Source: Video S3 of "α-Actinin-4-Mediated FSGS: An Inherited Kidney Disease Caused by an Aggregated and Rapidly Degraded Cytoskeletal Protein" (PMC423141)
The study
The authors study point mutations in ACTN4, the gene for the actin filament cross-linking protein α-actinin-4, that are associated with the human kidney disease focal segmental glomerulosclerosis. They use biochemical assays, cultured cells and mutant mice.

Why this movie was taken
It is one of three live-imaging movies comparing GFP fusions of wild-type (Video S1), K228E (Video S2) and T232I (Video S3, this one) α-actinin-4. Cells of a conditionally immortalized, differentiated mouse podocyte line were injected in the nucleus with plasmid DNA, kept at 37°C and imaged some hours later (2-4 h in the figure legend; signal at 4-6 h in the text). Single greyscale panel, apparently the fluorescence channel: brightness reports GFP-tagged T232I α-actinin-4. No clock or scale bar is visible in the two frames seen. Images for the related figure were collected 1 min apart; whether all 33 movie frames keep that interval is not stated.

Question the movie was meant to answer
Where in the cell is T232I α-actinin-4 found, and how does its distribution behave over time?

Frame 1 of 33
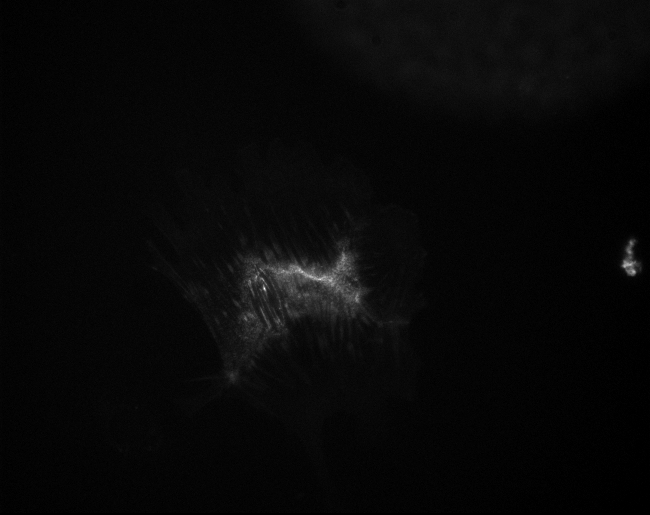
The podocyte is holding T232I α-actinin-4 mainly on a central actin array, leaving its broad outer lamella only faintly labelled. Podocytes wrap glomerular capillaries with foot processes, whose shape depends on an actin scaffold. α-Actinin-4 normally works there as an antiparallel dimer with an actin-binding domain at each end, tying filaments into bundles and helping link them to adhesions. Its bonds continually break and re-form, so the network can carry load yet remodel. T232I lies in the actin-binding domain, and other work shows that disease mutations there strengthen binding to F-actin and produce actin-rich aggregates (PMC4545552); the movie asks where this tighter cross-linker sits and whether it redistributes.

In this cell, the GFP fusion is concentrated in a bent central ridge, in a set of closely spaced parallel bundles beside it, and in short streaks pointing toward the margins. The bundles cross an oval with little diffuse signal, which could be the nucleus with fibres passing under or over it, though nothing here labels DNA. The streaks are probably stress-fibre segments or adhesion-linked bundles. Fine fibres meet at a focus in one corner of the cell, one of them running outward beyond it beside a small fan-shaped process. Grainy signal between bundles could be small clusters or a fine actin meshwork. The ridge may be dense cross-linked actin, but thicker cytoplasm would also brighten it, and without an actin marker I can't separate these. The isolated bright clump away from the cell is of uncertain origin. One frame says nothing yet about turnover.

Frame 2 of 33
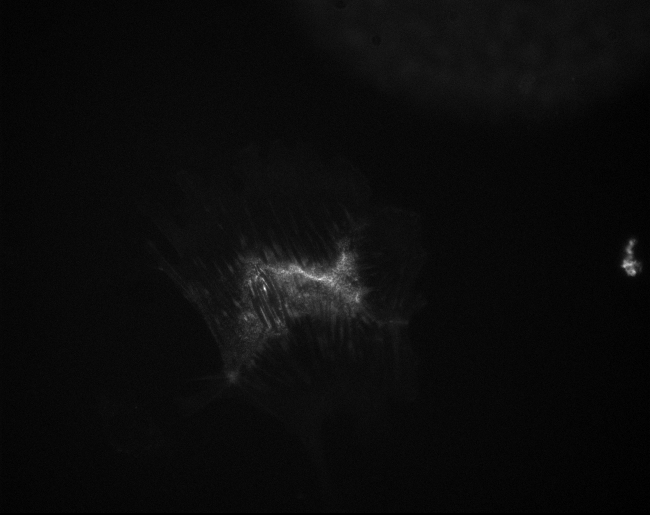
The podocyte's T232I α-actinin-4 scaffold holds its arrangement over this one interval. The central ridge keeps its bend, the parallel bundles keep their spacing and the bright spot on one of them, and the fibre focus stays in its corner. The lamella's faint streaks look marginally clearer, but the background rises slightly too, so I don't read this as new protein being recruited.

The actin bundles carrying the mutant therefore outlast one frame step, possibly about a minute. That would fit a cross-linker that holds filaments tightly, but stress fibres in other cells also keep their shape this long while their α-actinin exchanges within seconds to minutes. A stable pattern can thus hide rapid turnover of individual molecules, which would take photobleaching to measure. The grainy signal between bundles is too fine to follow grain by grain, so whether it moves remains open.

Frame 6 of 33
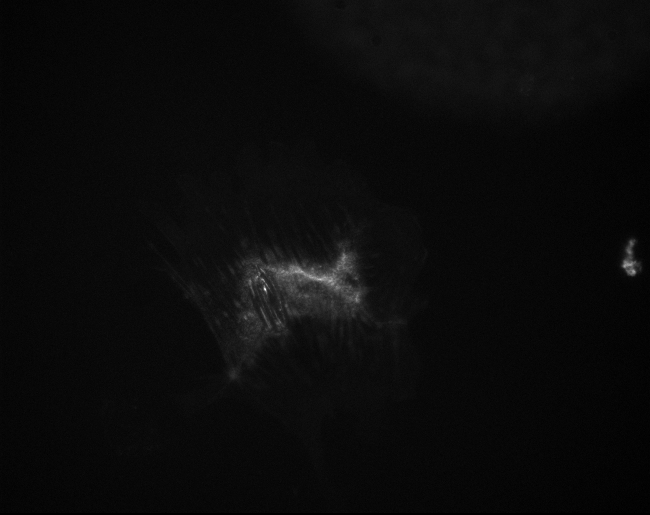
The podocyte keeps T232I α-actinin-4 on the same central scaffold while its thinner regions make small adjustments. Over four more frame steps the ridge keeps its bend and the parallel bundles keep their spacing and bright spot, so these assemblies are long-lived compared with the sampling. That extends the earlier stability but still doesn't measure how fast individual cross-linkers exchange.

Three places differ. Beside the forked end of the ridge, small dark gaps widen gradually, where the labelled meshwork may be parting or a vesicle or vacuole may be excluding the protein. On the same side, the lamella's margin now carries a faint, thin, curved line, possibly a ruffle or a rim of cortical actin, which would mean the edge remains active while the centre holds. At the far corner, the thin fibre running outward from the fibre focus has nearly faded, while the fan-shaped process next to it remains; the cell may be dissolving or detaching that fibre.

The outer streaks lose a little contrast against the cell centre. Much of the apparent dimming is shared by the empty background, so it belongs to the display scale and says nothing about bundle loss.

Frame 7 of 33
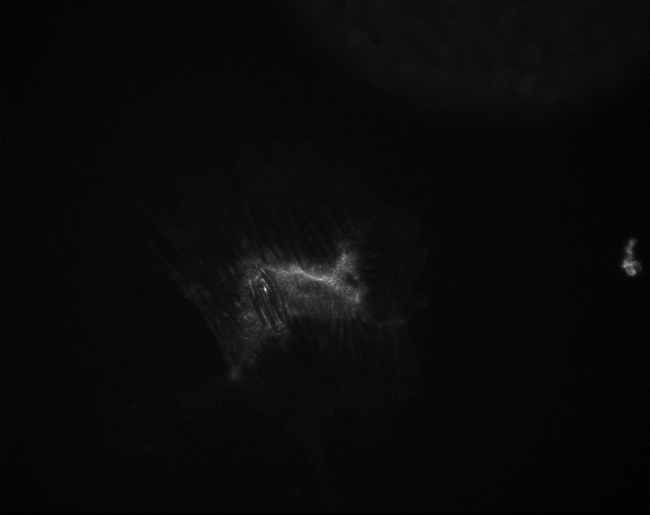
The podocyte's T232I α-actinin-4 scaffold again shows no clear rearrangement over this step. The ridge, the parallel bundles with their bright spot, and the fibre focus all stay in place, so the dense actin assemblies still outlast the sampling interval.

The fine streaks above the ridge run along the same lines with essentially the same contrast as one step earlier. The cell is neither taking these bundles apart nor building new ones fast enough to show in a single step.

The gap beside the ridge's fork persists and is slightly more open as its small dark patches run together, so it is probably a real region lacking the cross-linker; a parted meshwork and an excluding vacuole both remain possible. The curved line at the nearby margin is less distinct, which could be a short-lived ruffle subsiding, so I would hold my suggestion of edge activity loosely.

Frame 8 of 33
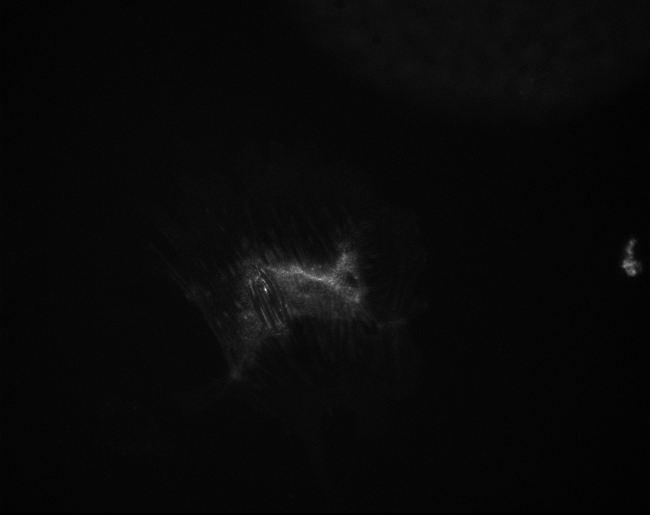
The podocyte leaves its T232I α-actinin-4 scaffold essentially unchanged over this step: the ridge, the parallel bundles with their bright spot, and the fibre focus all stay in place. The fine streaks on both sides of the ridge also keep their lines. The glow around them falls, but the empty background falls with it, so this is a change of display scale and I don't infer that the cross-linker is moving from cytoplasm onto filaments.

The gap beside the ridge's fork is the one local feature still developing. Its small dark patches have merged into a single, darker, better bounded hole with labelled meshwork all around it, nearly twice the area it had in frame 2, even though the neighbouring ridge hasn't shifted. The rest of the cell and the isolated clump have not sharpened comparably, so focus is a poor explanation. An enclosed hole like this slightly favours a vacuole or other organelle excluding the protein over a meshwork tearing open, but only a membrane marker could decide.

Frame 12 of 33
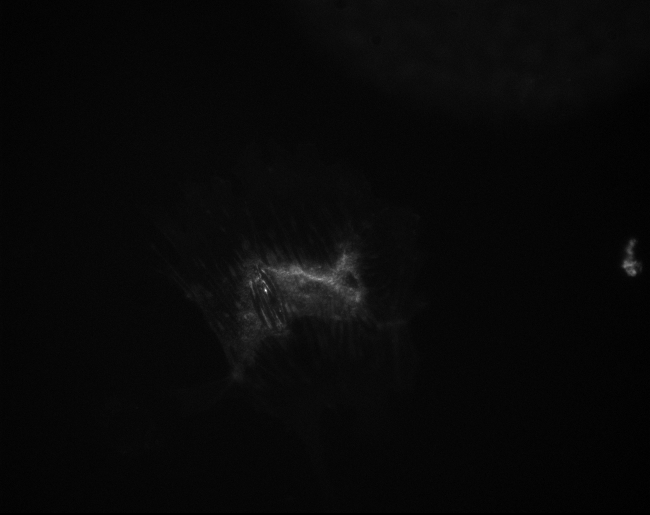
The podocyte holds T232I α-actinin-4 on the same dense assemblies through four more frame steps. The ridge keeps its bend and the parallel bundles keep their spacing and bright spot, so these structures have now persisted for eleven steps. Slow turnover of the actin assemblies, or steady replacement of their subunits in place, would look the same here.

The gap beside the ridge's fork stays open in every frame but no longer grows. A settled hole fits either a lasting vacuole or a stable opening in the meshwork.

Two small sites are changing in opposite directions. The fibre focus at the cell corner keeps losing signal relative to the rest of the cell, now about a quarter below its starting level against the cell centre, and the thin fibre that ran outward from it is gone. The isolated clump has not blurred, so cross-linked actin is probably loosening at what may be an adhesion site. Meanwhile a compact point just below the ridge gains contrast, a possible small cluster of the cross-linker. On the ridge's other side, a fainter point has been visible for several frames. At the margin near the fork, the lamella draws back slightly where its edge had bulged.

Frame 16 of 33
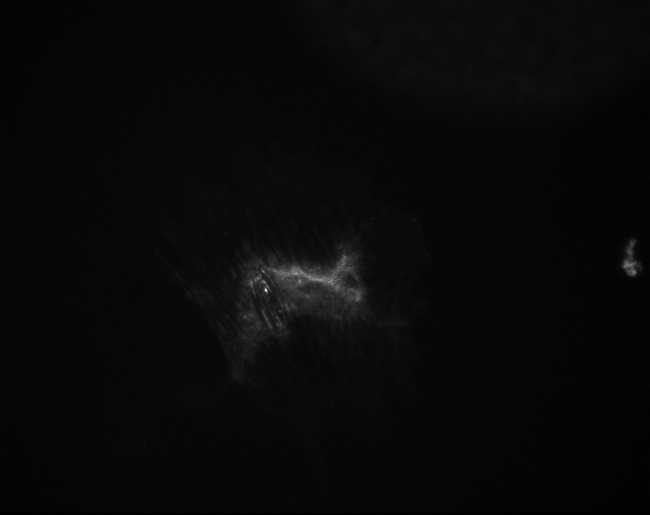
The podocyte still keeps T232I α-actinin-4 on the same dense assemblies: the ridge's bend, the parallel bundles and the bright spot on one of them now persist across fifteen frame steps. If cross-linkers are exchanging, they must be doing so without visibly changing the bundles' layout.

The compact point just below the ridge becomes prominent between frames 12 and 14 and stays, so the protein is probably collecting into a small, dense body there, or a labelled body has moved into the focal plane. The isolated clump keeps its sharpness over these frames, which makes a general focus change less likely.

The fibre focus at the cell corner stays in place but goes on fading relative to the cell centre, to roughly two thirds of its starting level. That supports my suggestion that its cross-linked actin is loosening.

The gap beside the ridge's fork remains open. It ends slightly less dark, but its borders have not moved inward, so I wouldn't call that closure. The lamella margin near the fork bulges outward again after its small withdrawal, which points to local cycles of retraction and protrusion.

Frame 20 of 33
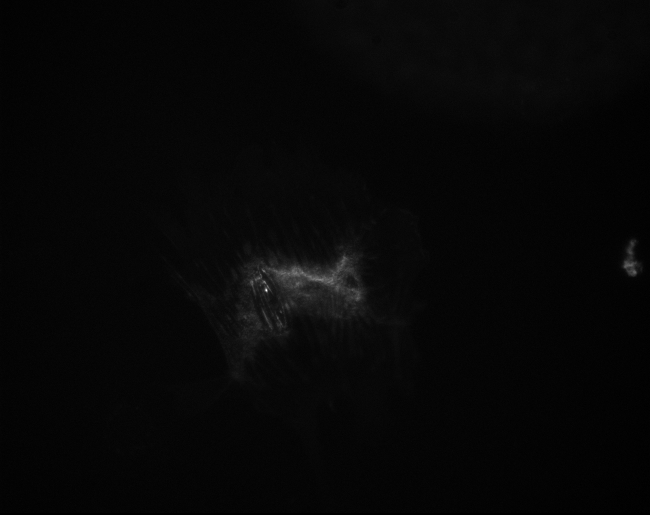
The podocyte still holds T232I α-actinin-4 on the same dense assemblies: over four more steps the ridge keeps its bend, and the parallel bundles keep their spacing and bright spot. Whatever exchange of cross-linkers occurs must be largely balanced in place.

The compact point below the ridge is not so fixed. Between frames 16 and 17 it shifts by about its own width toward the bundles while the ridge beside it holds still, and it then settles in the new place. A small body that moves in one step and stops could be a cluster pulled along or released by the actin around it, or a vesicle carrying the protein. The point above the ridge has been creeping slowly along the ridge in the same direction.

Fine parallel fibres below the ridge's forked end keep their lines and contrast. The fibre focus at the corner stays dim, with only a slight further loss. The gap beside the fork remains open and well bounded, so the slight lightening I noted at frame 16 was not the start of closure. Near that side, the lamella's curved margin is outlined by a thin line again.

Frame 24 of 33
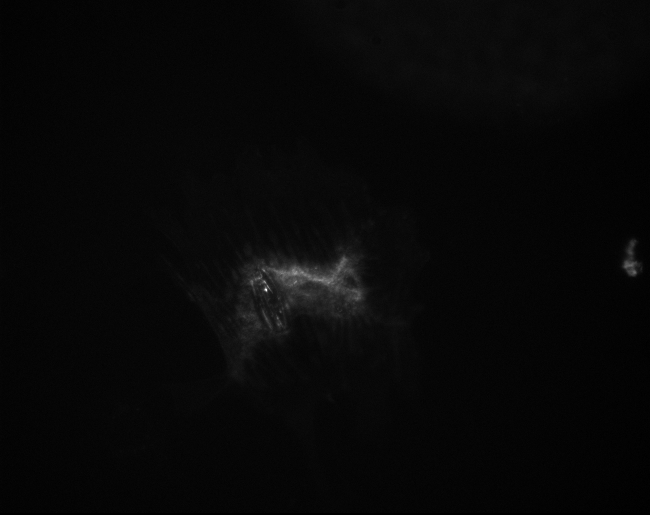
The podocyte keeps T232I α-actinin-4 on its long-lived scaffold, with compact points of the protein around the ridge. The ridge, parallel bundles and their bright spot stay in place. The point just above the ridge is faint around frame 22 and slightly clearer by frame 24, having crept a little way along the ridge since it first became visible. The one just below the ridge turns into a short tilted rod, and small dots begin to show in the meshwork below the fork. These could be small clusters of cross-linked actin, protein aggregates or labelled vesicles.

Over the same steps, the fine fibres below the ridge blur into grainier signal. The isolated clump also starts to lose sharpness, so a slightly higher focal plane probably accounts for the blur. It could also expose points that already existed, so I can't claim new clustering for the small dots.

The gap beside the fork stays open. The nearby lamella margin loses its outline and begins to indent between two lobes.

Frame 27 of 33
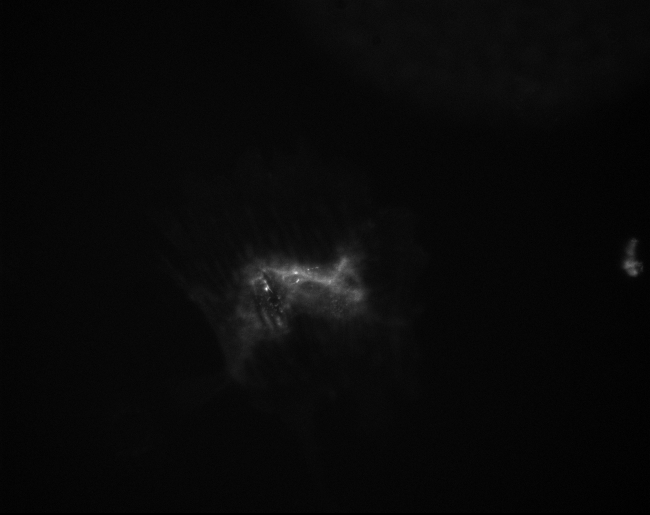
The podocyte shows T232I α-actinin-4 in more compact points, though which of them are new is uncertain. The points noted at frame 24 persist: the one above the ridge is joined by neighbours in a short row, those on and just below the ridge brighten, and separate dots appear in the meshwork below the fork and among the parallel bundles. Most of this change comes between frames 25 and 26.

The outer streaks and lower bundles blur at that same step, so a higher focal plane probably reveals points already lying above the basal fibres. Their persistence does make them real structures rather than noise. They could be protein aggregates, which other work reports for disease-mutant α-actinin-4, small actin clusters or labelled vesicles; growth of aggregates isn't excluded.

The ridge keeps its bend, and the bright spot stays in the bundle array, so I wouldn't read the blurred bundles as disassembling. The gap beside the fork remains open.

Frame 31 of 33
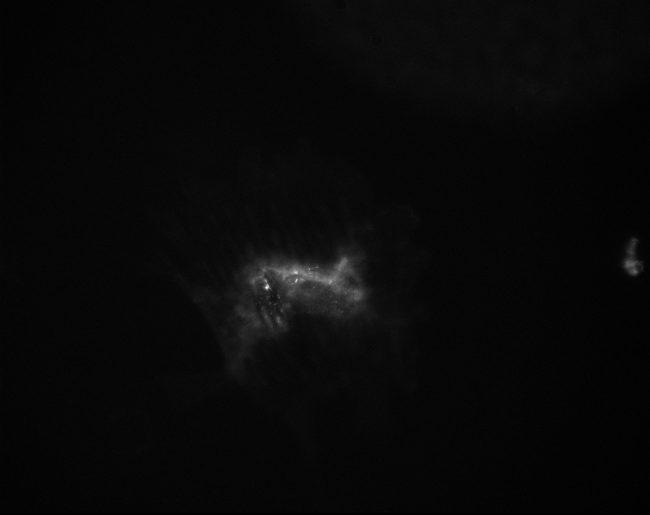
The podocyte now holds its compact points of T232I α-actinin-4 in place. Through four more steps, the short row above the ridge, the bright pair just below it and the dots among the parallel bundles keep their positions, and most show no steady growth. Two sites are exceptions: the fainter member of the pair below the ridge and the node at the base of the fork both gain contrast through these frames, so some accumulation of the cross-linker may be continuing there. Points this stationary look tethered, probably to the surrounding actin, which makes freely moving vesicles less likely, although the point below the ridge did shift once earlier. Anchored aggregates, small cross-linked actin clusters and docked vesicles all remain possible.

Some outer streaks above the ridge are slightly clearer again for a few frames, and the isolated clump sharpens with them, so a small return of focus explains the streaks. The points stay visible through it.

The ridge and bundles persist, and the gap beside the fork stays open. The nearby lamella's margin is faintly readable again and has withdrawn between two of its lobes, leaving a notch.

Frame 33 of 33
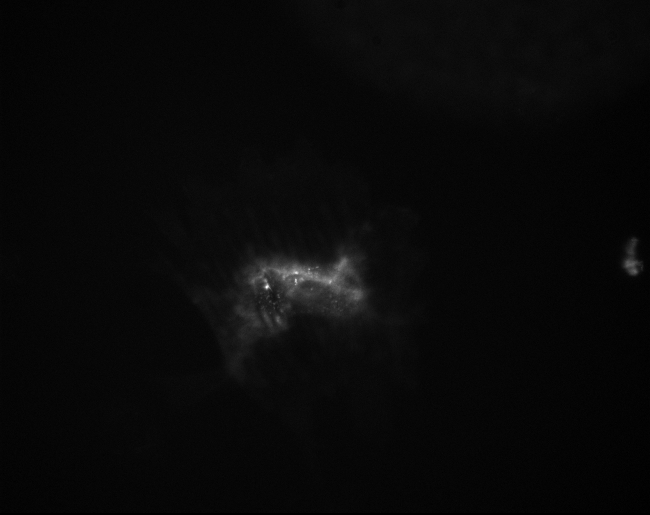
The podocyte ends the movie with T232I α-actinin-4 still on its long-lived actin scaffold and in compact points nested within it. The row above the ridge holds its place. The brighter point below the ridge changes shape slightly, from tilted to more upright, so it may be a small cluster that flexes or turns while tethered, and its fainter companion and the node at the base of the fork keep brightening. Most other dots among the bundles and in the meshwork below the fork hold steady, while the outer streaks stay soft, so a raised focal plane explains their visibility as well as accumulation does.

Across all 33 frames, the ridge and bundles persist. The fibre focus at the corner has lost about half its signal relative to the cell centre, most of that before the late blur, and the lamella near the fork ends with a notch between two lobes. The points are the main gain. The one below the ridge gained contrast well before the focus shifted, so it is the best candidate for real clustering of a tight-binding mutant; for the later dots, focus leaves the time of formation uncertain. Molecular turnover remains unmeasured. Attributing points to T232I needs more cells, since the wild-type cell in Video S1 also carries compact spots.

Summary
Podocytes rely on cross-linked actin to hold their shape. α-Actinin-4 normally ties filaments together through short-lived bonds; other work shows that disease mutations in its actin-binding domain bind actin more tightly and form actin-rich aggregates (PMC4545552). In this cell, T232I α-actinin-4 sits mainly on a bent central ridge, a neighbouring array of parallel bundles and fainter outer streaks. The ridge and array keep their layout through all 33 frames, about 32 minutes if frames are 1 minute apart, which is not confirmed.

Smaller parts do change. A gap lacking the protein opens beside the ridge's fork by frame 8 and then persists. The fibre focus at one corner fades steadily, to about two thirds of its starting level relative to the cell centre by frame 16, and loses a fibre that ran outward from it. A compact point just below the ridge gains contrast from about frame 8, is prominent by frames 13-14 and shifts once between frames 16 and 17. Many more points appear at frames 25-27, as the outer streaks and the isolated clump blur, so a raised focal plane probably reveals most of these. The lamella edge makes small local withdrawals and protrusions and ends with a notch near the fork. Overall brightness changes are shared by the empty background and don't report bleaching or loss of protein.

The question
The movie answers this partly. T232I α-actinin-4 lies on filamentous structures from the first frame, with grainy signal between them, and this distribution is largely static. By the end filamentous and punctate signal coexist. The points could be aggregates, small actin clusters or docked vesicles. For comparison, the wild-type protein in Video S1 lies in many short peripheral streaks and a bright central region, in a cell whose edge ruffles: its fine pattern correlates at about 0.66 with itself five frames later, against 0.90 here. The K228E protein in Video S2 is drawn into coarser bright masses joined by threads, and its main masses also persist. This fits a more static scaffold for the mutants, but there is one cell per movie, focus changes in all three, and equal frame intervals are not confirmed. The wild-type cell also carries compact spots, so points alone don't mark the mutation. The movie does not measure molecular exchange or confirm actin binding; that needs photobleaching, an actin marker and several cells.

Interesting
1. The point below the ridge gains contrast before the focus shift, moves by about its own width in one step, then elongates, and a fainter companion brightens beside it to the end. It may be a growing protein cluster tethered to actin that was pulled or released once, or a vesicle. I am confident of the timing and shift, but not of its nature. Z-stacks with actin and membrane markers, then actin depolymerization, would test tethering.

2. A bright spot stays on the bundle array from frame 1 to 33 and gains on the cell centre by about a third by frame 24. It could be an early cluster of the same kind as the later points, or a dense actin node; a focus effect on its brightness is not excluded. Photobleaching the spot, a point and a plain bundle would show whether their exchange rates match.

3. The gap beside the fork forms as small dark patches merge, nearly doubles in area between frames 2 and 8, and then holds its size until the late blur. It may be a vacuole or organelle excluding the protein, or a stable opening in the actin meshwork. I am fairly sure it is real, but not which. Membrane, fluid-uptake and actin labels would separate these.

